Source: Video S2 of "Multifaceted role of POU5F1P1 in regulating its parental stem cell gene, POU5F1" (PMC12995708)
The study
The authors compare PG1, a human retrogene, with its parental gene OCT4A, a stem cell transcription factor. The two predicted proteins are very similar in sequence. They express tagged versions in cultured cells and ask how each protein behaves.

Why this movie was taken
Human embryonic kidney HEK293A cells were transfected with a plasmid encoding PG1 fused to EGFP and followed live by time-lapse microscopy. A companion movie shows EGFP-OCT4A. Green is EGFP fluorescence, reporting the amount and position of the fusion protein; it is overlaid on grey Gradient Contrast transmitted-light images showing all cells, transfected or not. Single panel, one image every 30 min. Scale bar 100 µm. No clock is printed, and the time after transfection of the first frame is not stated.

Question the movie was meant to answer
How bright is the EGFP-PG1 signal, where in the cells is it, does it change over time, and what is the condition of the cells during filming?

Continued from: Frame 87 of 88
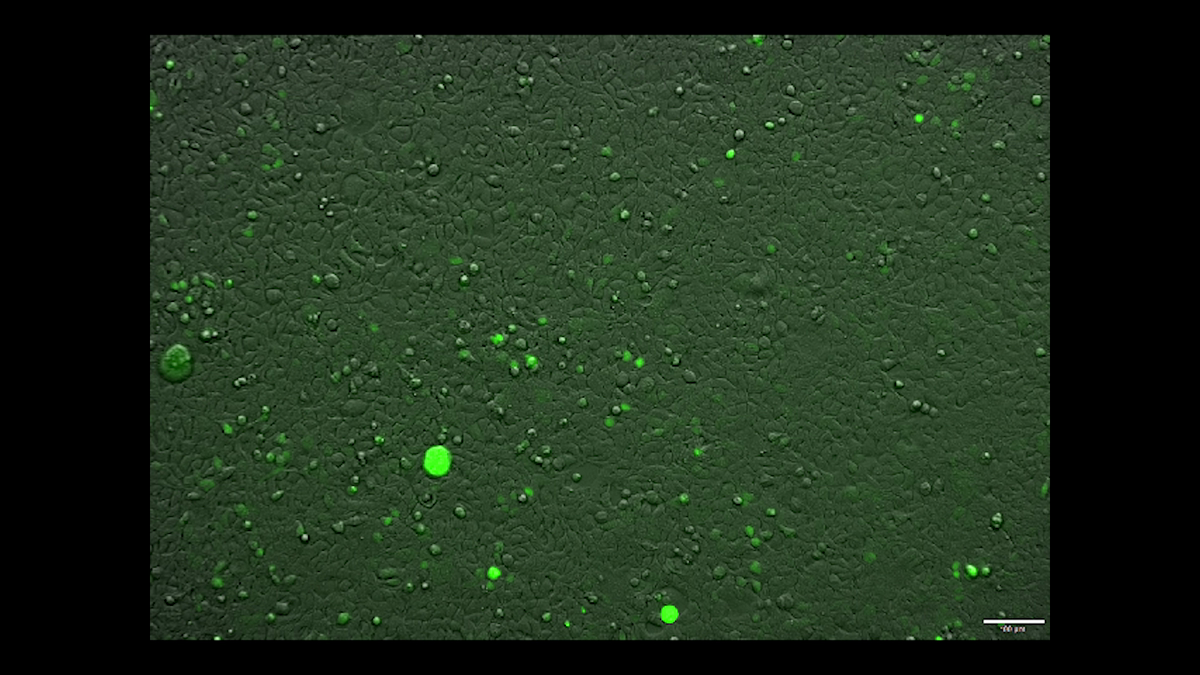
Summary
HEK293A cells transcribe the transfected plasmid and make EGFP-PG1. Each cell's signal depends on synthesis, turnover, dilution by division and cell shape. The 88 frames hold 44 different images, each shown twice, so at 30 min per image the movie covers about 21.5 h. Dividing neighbours stay round for one to three images, 0.5-1.5 h, which fits that spacing (HeLa mitosis takes about an hour, PMC3180452). At the start, islands surround open substrate and few cells show EGFP-PG1. Over 6 h the islands advance and fuse, probably mainly by crawling and spreading, with division adding cells; detectable signal patches triple within 3 h. The main gap closes by about 7.5 h, and by 12 h the monolayer is nearly continuous.

Afterwards expression stays patchy and rises only slowly, cell by cell. Individual cells brighten as they compact, and some later flatten and dim. Others stay round, detach or, in one case around 19.5 h, leave bright fragments suggesting death. Round cells without clear EGFP-PG1 are common throughout; some divide, others are dying or shedding. By 20.5-21.5 h large fluorescent bodies drift over a still-attached layer. Crowding, transfection stress and PG1 itself remain possible contributors to cell loss.

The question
The movie answers partly. EGFP-PG1 is dim to moderate in most expressing cells and strong in a few, often compact or round ones (frames 1, 25, 49, 73). Detectable patches rise from about 23 to 71 in 3 h, 97 at 12 h and 122 at the end; only about 20-35 are bright at any time after 6 h. The background glow halves meanwhile and the brightest cells saturate the display, so these counts are approximate. The companion EGFP-OCT4A movie, with the same background level, has far more signal: about 227 patches, 121 of them bright, against 97 and 19 here at 12 h. So PG1 accumulates less in these fields, although transfection efficiency is not controlled. Compact signals are about 15 µm wide in both movies, so nuclear and cytoplasmic protein cannot be separated. Elsewhere this retrogene's protein (POU5F1B) was mainly cytoplasmic in transfected 293T cells (PMC9392749), though nuclear localization has also been reported (reviewed in PMC3933561). Most cells form an intact layer by frame 49 and keep it through frame 87. The companion culture also becomes confluent and contains rounded cells, so rounding is not specific to PG1; harm by PG1 needs EGFP-only controls.

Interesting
1. Some compact, bright cells later flatten and dim (around 15-18 h), and neighbours pressed together at about 7 h separate again. Shape change may concentrate existing protein, so brightness need not mean new synthesis. Confidence is moderate; co-expressing a second, stable fluorescent volume marker and measuring EGFP/marker ratios in three dimensions would test it.

2. The lower-right cell stays bright for about 20 h, round for most of that time and lobed from about 19.5 h. It could be a dying cell with a largely intact membrane, or an arrested living cell; mitosis is unlikely to last that long. Its persistence is clear, but its state is uncertain. A membrane-impermeant dye, a caspase reporter and a DNA label could distinguish these.

3. A giant cell without clear EGFP-PG1 rounds at about 15 h, splits into about six lobes at 16 h and is replaced by spread cells half an hour later, probably a multipolar division of a polyploid cell. Bodies about 50 µm across appear at 20.5 h and drift; detached giant cells, fused cells, clumps or debris are possible. Drift is well supported; identity is not. Membrane and DNA staining with confocal imaging, alongside EGFP-only and untransfected cultures, would show what they are and whether PG1 matters.

